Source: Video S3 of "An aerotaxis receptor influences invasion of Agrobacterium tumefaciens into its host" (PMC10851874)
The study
The authors examine Atu1027, a predicted chemoreceptor with an N-terminal globin domain, in the plant pathogen A. tumefaciens C58. They delete its gene, put it back on a plasmid, and compare strains in tests of motility, response to air, biofilm formation and plant infection.

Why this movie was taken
It is one of three matching movies (wild type, deletion mutant, complemented strain). This one shows the complemented strain C58Δ1027+, the deletion mutant carrying atu1027 with its native promoter on a plasmid. Mid-log cells were suspended in chemotaxis buffer with 14.6 mM sucrose as energy source. A drop of 2 or 3 µl (the paper gives both) was placed on a coverslip and inverted over an excavated slide, so that air surrounded the drop; the coverslip was sealed with Vaseline. Single-panel, greyscale optical microscopy at 1000× magnification, with no fluorescent marker described. The paper's still photographs were taken at droplet edges after 5, 10 and 15 min; the movie's own start time, frame interval and scale are not given.

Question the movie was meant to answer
How do cells of the complemented strain move and distribute themselves when the drop is exposed to atmospheric air?

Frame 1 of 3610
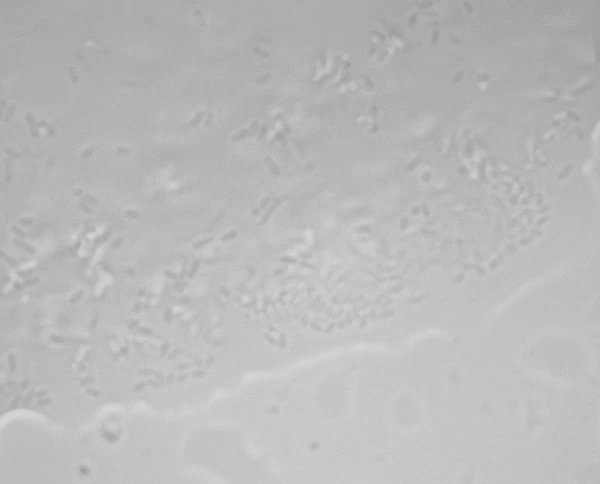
The rods are Agrobacterium tumefaciens cells suspended near the rim of a hanging drop, where oxygen enters from the surrounding air while respiring cells consume it, so a gradient can form across the liquid. In this species, flagella clustered near one pole drive swimming. Chemoreceptors control the kinase CheA, whose phosphorylated partner CheY changes flagellar rotation and so biases the swimming path. Atu1027 carries a globin domain, which in related receptors binds oxygen through heme; here the gene has been restored on a plasmid, to test whether the deletion mutant regains its normal response to air. Sucrose supplies energy, so cells should be able to swim.

The population is already unevenly distributed. Scattered single rods and small clumps occupy the interior, while many cells crowd into curved patches just inside what is probably the scalloped drop margin, leaving a nearly cell-free strip between them and the edge. This could mean that cells gather at a preferred oxygen level short of full air exposure, but drying, flow or the thin wedge of liquid at the rim could also hold them there. Some rods are blurred, from depth or movement; one frame cannot show which cells swim, or how long the drop has been exposed.

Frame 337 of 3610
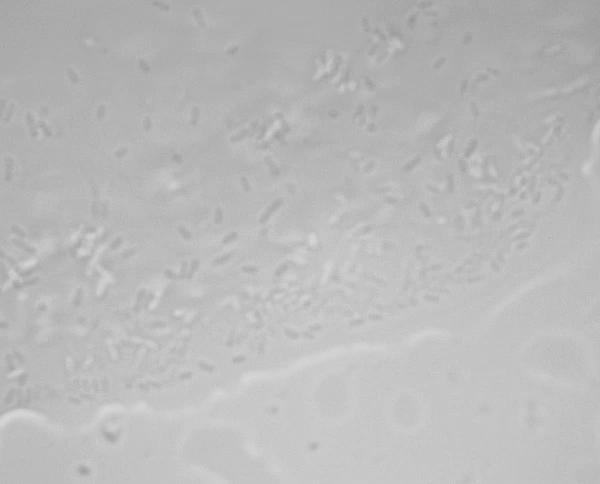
The cells now separate into two populations: some are stuck in place, while others keep relocating. Several interior clumps and single rods hold the same position and orientation throughout, so they are probably attached to the coverslip. Loose rods between them change places, and the crowd near the rim rearranges again and again. Its curved patches break up and re-form, and by now they have spread along the rim into a more continuous, uneven band.

This turnover shows that the rim cells are not simply trapped by drying, as the first note allowed; the margin has not visibly moved either. Flagellar swimming is the likely cause, with cells crowding and sometimes lining up in the thin liquid, but flow could carry loose cells past attached ones, and individual paths cannot be followed here. The band persists just inside a narrow, nearly empty strip, which fits cells repeatedly returning to a favoured oxygen zone. It does not yet show that Atu1027 steers them there.

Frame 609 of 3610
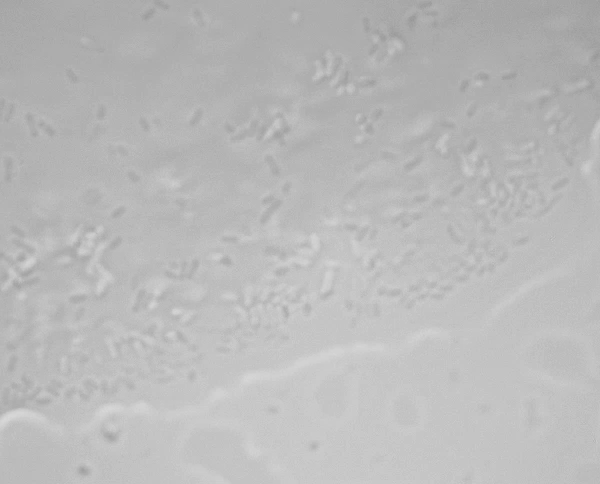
The band now looks close to a steady state, with cells constantly changing places inside it but no clear gain or loss in the crowd. Its outermost cells repeatedly form short chains along the rim. One stretch thins to almost single file, parallel to the margin, then thickens into a loose double row, while patches farther in pack and loosen. Attached clumps and rods stay put, and loose cells briefly settle against one fixed interior rod and leave again, so contact does not always lead to attachment.

The mobile cells probably swim into the rim zone, slow or turn there, and swim back out. Their outer limit is rather sharp, and cells line up along it, which suggests that liquid too thin to swim in may stop them. The empty strip is therefore weaker evidence for a favoured oxygen level than the last note implied. Preference and confinement could act together, and only comparison with the mutant can show what Atu1027 contributes.

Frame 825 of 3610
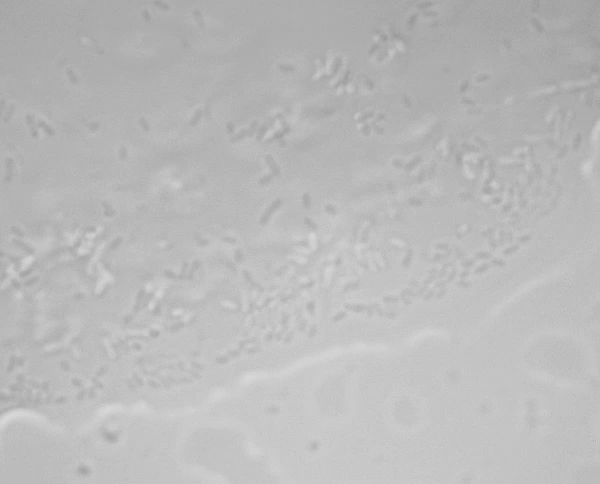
The rim cells keep exchanging without a clear net gain, so the band remains near steady state, but its outer limit now behaves like a line that cells repeatedly reach and follow. Rods there string into a single-file chain, thin out, then refill as a loose double row at almost the same distance from the margin. Just behind this row lies a cell-poor pocket, so cells are not simply stacking inward from the edge. Swimmers probably turn along the thin liquid and stay there for a time; a preferred oxygen level could produce the same line, and the frames cannot separate the two.

In the interior, a loose rod twice pairs with one stationary rod in a V, so contacts remain brief. One small clump now looks more like a rosette. In A. tumefaciens, rosettes are known to form when cells stick together by polar polysaccharide, but a tilt or focus change could also explain this view.

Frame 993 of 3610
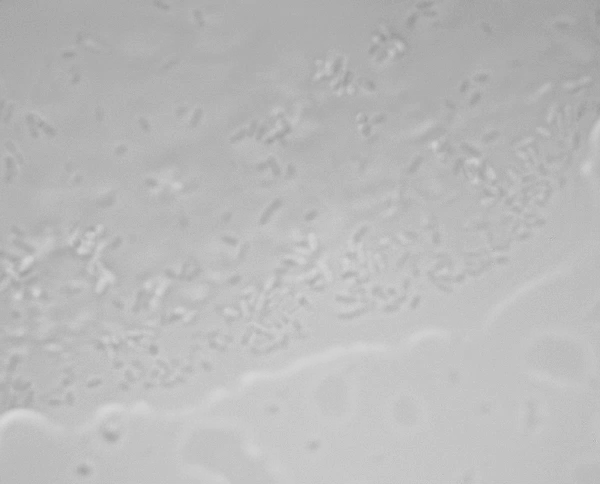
The rim cells switch from lining up in rows to gathering in rounded patches, while the zone they occupy stays the same. The chain seen last time breaks up, another forms farther along the rim almost in single file, and it too dissolves. Cells then collect in several bulging clusters separated by gaps, and the cell-poor pocket behind the earlier row fills in. The row and pocket were therefore passing arrangements. The outer limit, by contrast, lasts as its occupants rearrange, as expected if motile cells keep meeting a physical or oxygen-related boundary. Crowded swimmers may also drag one another through the shared liquid, making the patches partly collective, but weak flow remains possible.

In the interior, the rosette-like clump quickly shrinks to a few cells, then gains and loses neighbours. That weakens my suggestion of a polar-adhesin rosette; loose cells probably gathered briefly around a few attached ones. The larger clumps stay fixed, with no clear growth.

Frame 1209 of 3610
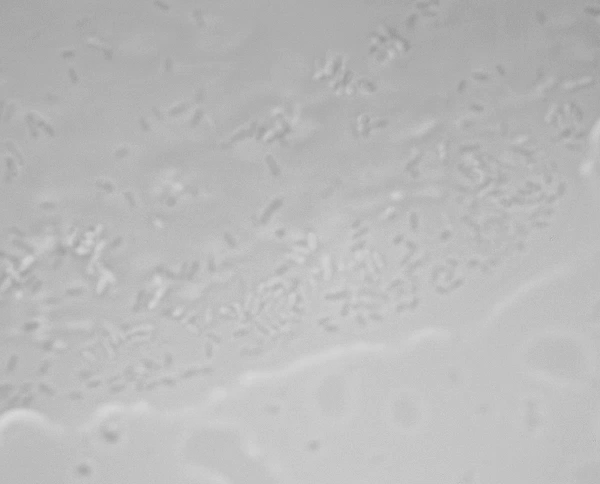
The rim cells reorganise one stretch at a time, so the crowd seems to be driven by local swimming and encounters rather than by a shift in oxygen across the whole drop. Cells briefly form an almost continuous chain along one stretch, which then breaks into short rows and small knots. Meanwhile a neighbouring patch packs tightly, with some of its rods side by side in two groups that slant in opposite directions, and another chain, nearly single file, assembles farther along the rim. Close packing of rods in thin liquid probably produces this order. A drop-wide change in oxygen should move the band together, yet its outer limit stays put.

By the end, several groups show curved or ring-like packing. Bacteria swimming close to a surface often follow curved paths; circling or mutual dragging could therefore bend these groups, but chance packing is also possible.

In the interior, a V-shaped pair is reduced to one rod, while the larger clumps remain fixed, again consistent with brief contacts beside stable attachment.

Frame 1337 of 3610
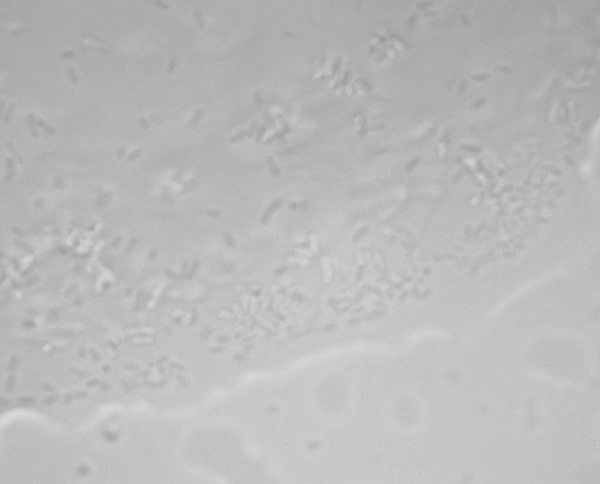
The rim crowd keeps turning over without clear net gain, and its curved packing proves short-lived. The small ring near the margin loosens, another ring-like knot appears a little farther along the rim, and that is soon gone too. A neighbouring patch briefly arranges its rods in nested arcs, then breaks up and packs into a compact group along the outer limit. Probably crowded swimmers deflect and drag one another; lasting vortices, which my last note left open, are not supported, and the rings may be chance encounters.

The band is also not wholly mobile. Several rods within it hold position and orientation while others pass around them, so attached cells contribute to the crowd. Just inland, one V-shaped pair loses a rod while its partner stays, and a newly arrived rod remains in place through the end of this interval. This suggests attachment may be adding cells slowly, though one rod cannot show a trend.

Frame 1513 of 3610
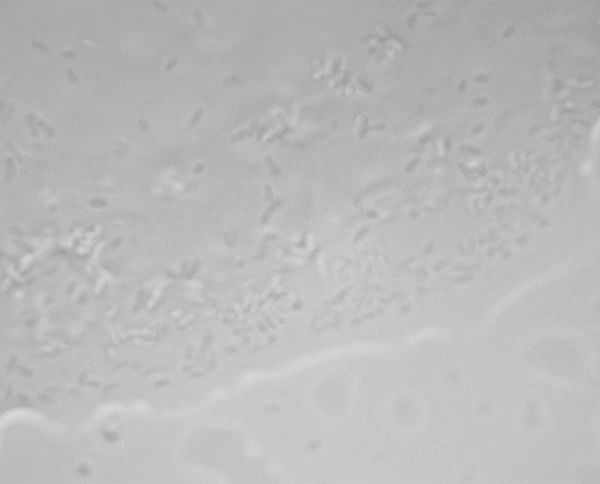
The attached cells now seem to give the mobile crowd a partial framework. Two or three nearly parallel rods just behind the rim keep their place throughout, although late in the interval they look shorter, as if standing more on end or partly replaced. Meanwhile the compact group between them and the margin flattens into loose arcs, thins to scattered cells, re-forms as a chain and ends as a small ring-like knot. The neighbouring patch behaves differently: its rods rearrange, yet it stays crowded in the same place. A few attached cells may slow or deflect swimmers there, but thinner liquid or a local flow pattern could also keep it crowded.

Farther along the rim, another patch tightens and then loosens, and the band's outer limit barely shifts, so the population as a whole still shows no net advance toward air or retreat from it. In the interior, a second rod settles at the end of a fixed rod late in the interval, too recently to call attachment. The larger clumps show no clear growth.

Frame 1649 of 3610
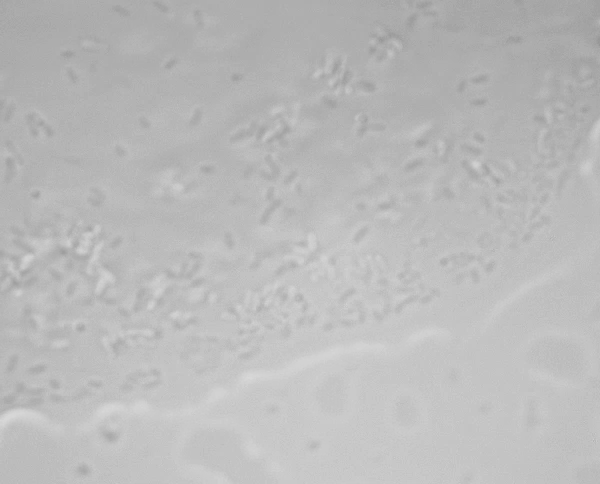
The rim crowd breaks into separate groups without shifting as a whole. An almost continuous chain first strings out along the outer limit, then gives way to compact knots. Toward the end, a small group stands apart with gaps on both sides and stays in nearly the same place while its rods rearrange, ending as an arc. Crowded swimmers probably hold one another up by collision and shared flow, though a local pocket of liquid depth could also retain them. A change in oxygen level alone would not readily explain such patchiness.

The persistently crowded patch contains a compact, rounded body that barely moves. It could be a cell standing on end: A. tumefaciens is known to attach by one pole, though a particle is possible. The rod that recently settled against a fixed interior cell is still there, making attachment more likely, while other rods gather briefly around its neighbour. Large clumps show no clear growth.

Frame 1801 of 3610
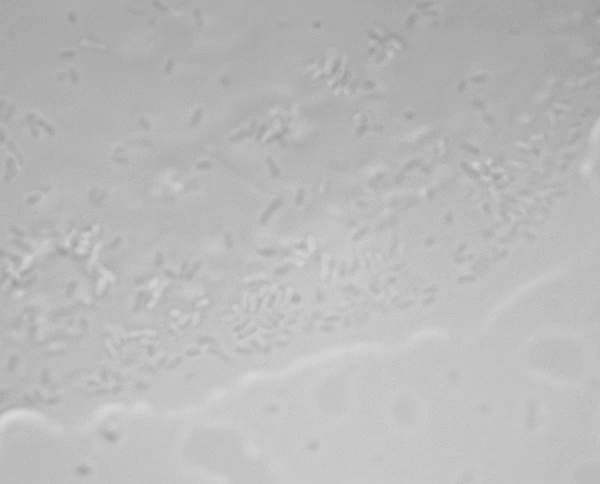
The crowded rim cells extend an alignment that was already present in part. The persistently crowded patch starts with a few parallel rods beside jumbled ones; by midway these belong to a row of about six, which keeps nearly the same place and arrangement to the end. Rod shape and close packing in thin liquid probably favour this order: cells that collide tend to turn alongside one another, without needing any chemical signal. The row's persistence suggests that some of its rods are attached, and a neighbouring palisade of rods recurs in nearly the same place, so attached cells may help template it.

The group that stood apart is short-lived. Swimmers first fill the gaps to make an almost continuous band, then leave scattered rods, a brief knot and finally a few cells. The outer limit again stays put, so local encounters still explain this better than a drop-wide oxygen change.

In the interior, the rod I thought was attaching to a fixed cell has gone, so that was a prolonged but reversible contact. Another rod settles nearby and holds position for most of the interval. The compact rounded body persists in the crowded patch, its identity still unresolved.

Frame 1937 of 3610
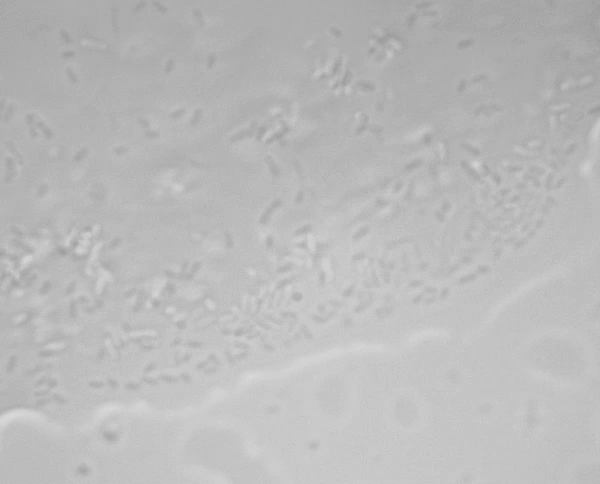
The aligned rods sort into passing visitors and a few cells that stay. The palisade behind the crowded patch loses its ranks early in the interval, and one upright rod remains at its end, holding place and orientation to the end. This supports my suggestion that attached cells give neighbours something to line up against, while showing that most of the palisade was mobile. The adjacent crowded patch still contains short parallel rows, and its compact rounded body has not moved.

Farther along, a rod fixed at the band's outer limit is joined end to end by another, and the pair then stays together. This could be the start of polar adhesion or another long, reversible contact. The next patch packs densely, then opens into an arc following the limit, while a single-file chain assembles late at the opposite end of the band. The limit itself holds, so the movie still shows local reorganisation without net movement toward or away from air.

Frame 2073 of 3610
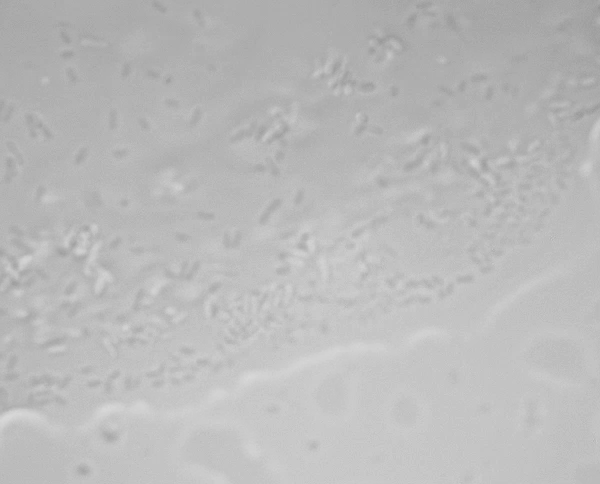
The swimmers return to an arrangement seen much earlier: a loose double row along the outer limit with a cell-poor pocket behind it. The patch there first packs densely, then loosens and thins until few cells remain inland of the row. This recurrence suggests that the limit is a lasting feature of the drop that guides whichever cells arrive, while patches are temporary traffic. Thin liquid probably provides that guide, though an oxygen-dependent turn could act at the same line.

The end-to-end pair at the limit has lost its partnership, leaving one rod in nearly the same place, so it was probably a long, reversible contact rather than polar adhesion. In the persistently crowded patch, the side-by-side rank keeps nearly the same place and arrangement, as partly attached rods would, but the compact rounded body beside it is no longer distinguishable late in the interval. If it left, it was not permanently attached; a standing cell tipping over is another possibility. The larger interior clumps stay fixed, and the band shows no net shift toward or away from air.

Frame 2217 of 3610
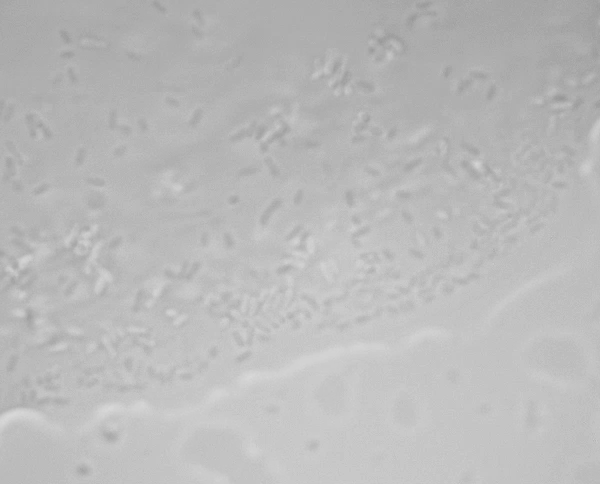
The rim cells spread out along their outer limit, replacing separate groups with a longer band. The double row holds briefly, breaks into scattered rods, and then refills until a nearly continuous, uneven line links the persistently crowded patch to the patch farther along the rim. That farther patch ends looser, so some of its cells probably moved along the limit, although swimmers from the interior could also have supplied the line. The limit barely shifts, which again fits cells being guided along it rather than advancing toward air.

Loose rods also enter the cell-poor pocket late, beside one rod that keeps nearly the same place there from start to finish. The pocket is therefore accessible to cells, and its emptiness probably reflected passing traffic rather than lasting avoidance of its oxygen level. The crowded patch keeps its side-by-side ranks while individual rods rearrange. In the interior, a small fixed group gains close neighbours at the end, too recently to call attachment.

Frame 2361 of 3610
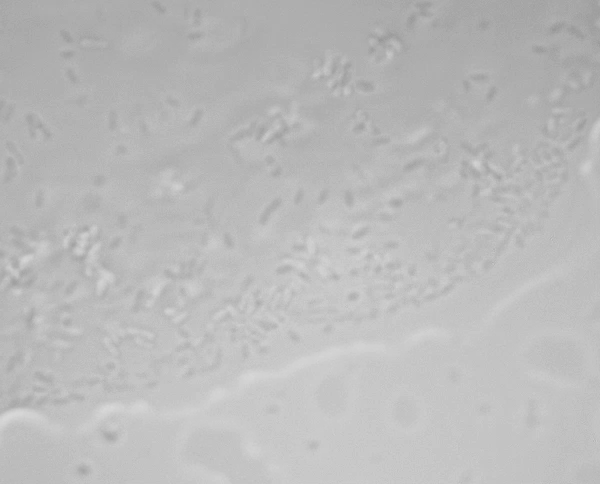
The rim swimmers shift from following their outer limit to filling the space behind it. The long band first breaks into scattered rods, while the patch farther along the rim packs tightly. It then refills, and by the end cells lie several deep between the limit and a small fixed interior group, so what was a cell-poor pocket is now occupied. This strengthens the view that oxygen there does not exclude cells, and that passing traffic sets local density. The side-by-side rank in the persistently crowded patch becomes less regular late, but several of its rods remain in place, so only part of that order is passing traffic. The limit itself barely moves.

Attachment remains mixed. A long interior rod stays fixed throughout; it may be a cell nearing division or two cells end to end, but it does not visibly separate. A nearby rod that held still for most of the interval is replaced late by two short, dark shapes, perhaps because it tilted, or left as others arrived. A small round body appears late in the refilled pocket, possibly a cell standing on end.

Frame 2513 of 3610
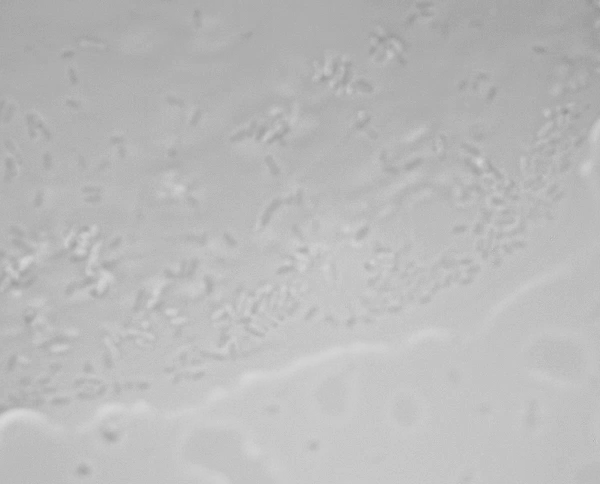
The rim swimmers pass from a line to a denser group and open a new gap, while the outer limit holds. Cells in the refilled pocket first thin behind a nearly single-file chain; the chain then breaks, and its stretch thickens into a compact group several cells deep that later spreads along the limit. A cell-poor gap now separates this group from the persistently crowded patch, whose side-by-side rank is regular again, though its pattern has partly shifted. Local traffic still explains this better than a moving oxygen zone, and ranking that stays in one place suggests that thin liquid or a few attached cells favour alignment there.

Attached interior cells keep receiving visitors. One fixed rod gains an end-to-end neighbour that lies at an angle by the end, perhaps a loosely tethered cell pivoting or a replacement. The long rod stays put but remains undivided. The small round body has gone, so it was not a lasting attachment. A single rod again occupies the site of the two short shapes, which makes a temporary tilt plausible.

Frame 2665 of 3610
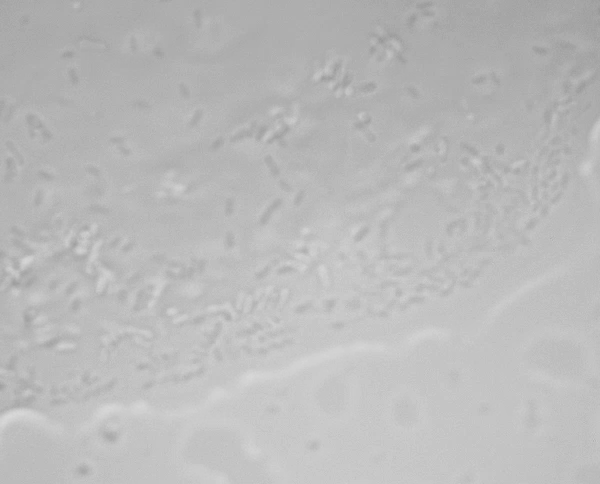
The rim swimmers spread along their outer limit again, so the compact group proves temporary. It first thins and re-forms, and a line of cells then extends along the limit. The densely packed patch farther along the rim loosens late into files beside the limit. Some of its cells probably feed the band, though individual paths cannot be followed. By the end only a few separate rods occupy the gap beside the persistently crowded patch, while the limit holds, again without net movement toward or away from air.

The crowded patch keeps an inland rank of side-by-side rods, with a second row on its margin side that slants the other way. Late in the interval a chain forms from a long-standing pair of rods to the patch, well inland of the limit. Cells therefore also line up away from the thin edge, perhaps because attached rods deflect or briefly hold swimmers. A branched group near the rim and the larger interior clumps keep their places despite passing visitors, with no clear growth. The long rod remains undivided.

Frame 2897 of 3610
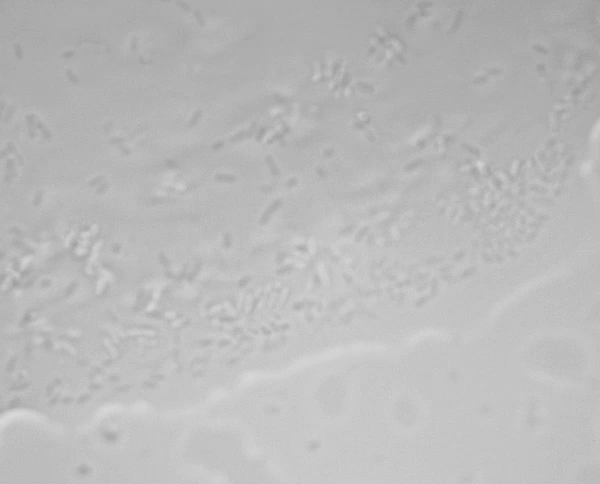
The rim swimmers concentrate again in the patch farther along the rim, turning its loose files into a dense, many-celled group that persists to the end of this interval. Meanwhile the middle of the band forms an almost continuous line, briefly stacks into nested rows, then loosens. Both groups keep to the same outer limit, so local crowding still fits better than a drop-wide response to oxygen.

The persistently crowded patch remains two-layered. Its inland rank of side-by-side rods keeps nearly the same place and orientation, while cells between it and the margin thin out, refill and finally line up roughly along the rim. Part of the rank is probably attached and arrests or aligns passing swimmers, though individual replacements could be missed.

The inland chain dissolves early. The fixed interior rod loses its angled end-to-end neighbour, so that was not lasting attachment. The long rod briefly gains short neighbours but remains undivided, and the larger clumps show no clear growth.

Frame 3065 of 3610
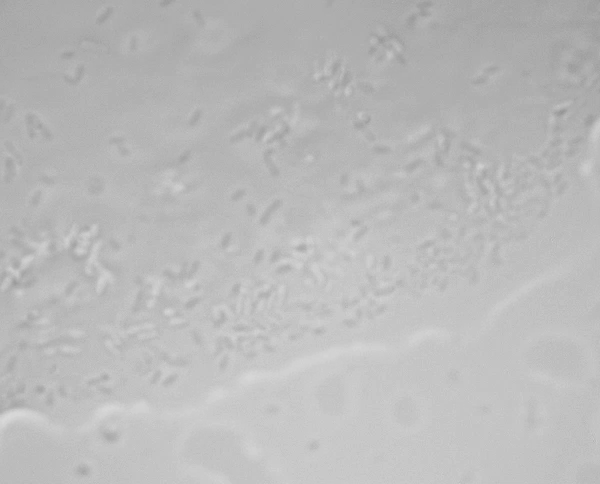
The densest rim group disperses along and behind the outer limit. The far patch first stays packed, then sends a looser group toward the middle of the band, and by the end only a smaller, open cluster remains. Its concentration was therefore temporary crowding. The limit holds as cells redistribute, so this is still exchange within the rim zone, with no net move toward or away from air.

The inland rank persists, but its rods stand more upright and more openly spaced by the end, while cells between it and the margin lie across them. This supports a partly attached rank only in part: some rods may be pivoting on one pole, or visitors may have replaced them. Midway, loose rods briefly bridge the rank to the branched fixed group.

In the interior, one rod that held position for most of the interval fades and is gone, probably released into deeper liquid. The long rod remains undivided, and the large clumps do not visibly grow.

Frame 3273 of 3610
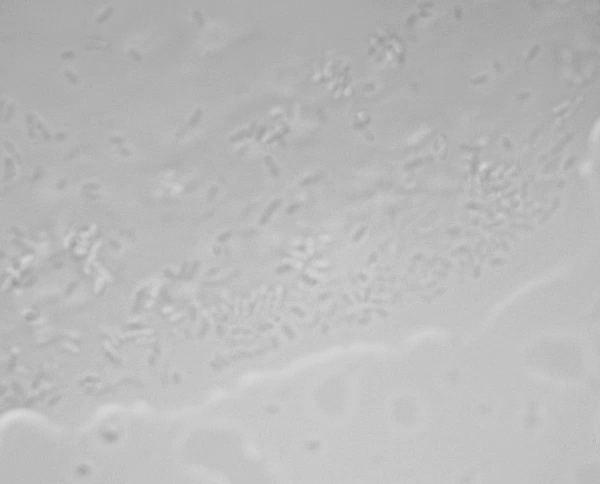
The inland rank holds its place and regains close side-by-side order, so the loosening in my last note was temporary. Its row lengthens along the rim to about eight nearly parallel rods, then its ends become less regular, while a core of rods remains. Cells between it and the margin reshuffle throughout and finish partly as a chain along the outer limit. A few attached rods probably anchor the rank and passing swimmers extend it, although replacement of individual rods could be missed.

The small fixed group just inland changes too: by the end its rods radiate from a common centre. Polar adhesion could produce such a rosette, but the arrangement is recent and earlier contacts here came and went. The long rod gains brief neighbours, once forming a Y, and remains undivided.

Along the rim, the middle of the band fills, compacts and thins again, and the far patch partly repacks. The limit still holds, with no net shift toward or away from air.

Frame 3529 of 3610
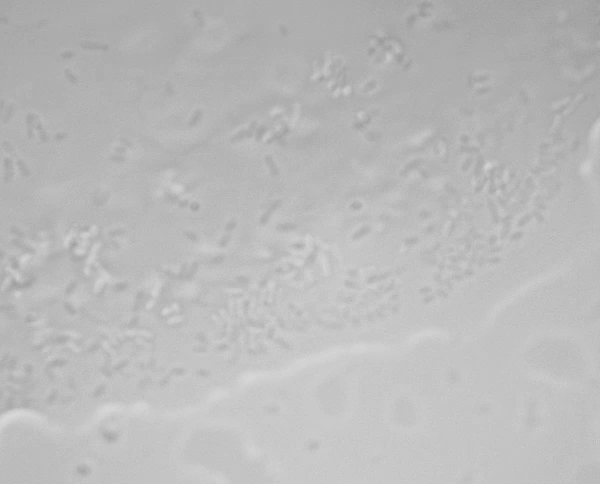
The inland rank keeps its core of side-by-side rods while the cells around it turn over, which strengthens the case for a few attached rods anchoring passing swimmers. The rank first extends along the rim, then some rods at one end turn across the row. Midway, a chain links its other end to the small fixed group inland, then breaks. Rods nearer the margin pack into a knot, and by the end they stand roughly parallel to the rank, making it deeper.

That fixed group loses the radiating form I described last time, becoming hooked and then irregular, so a stable polar-adhesin rosette is not supported. Two small round bodies appear inland and stay put: one from about midway beside a single fixed rod, the other late and abruptly beside a fixed clump. Both could be cells standing on end. The long rod remains undivided.

Along the rim, a thin single-file line gives way to a compact middle group, separated by a gap from the far patch, whose cells spread into files. The outer limit still holds, without net movement toward or away from air. Whether Atu1027 influences this traffic requires comparison with the mutant.

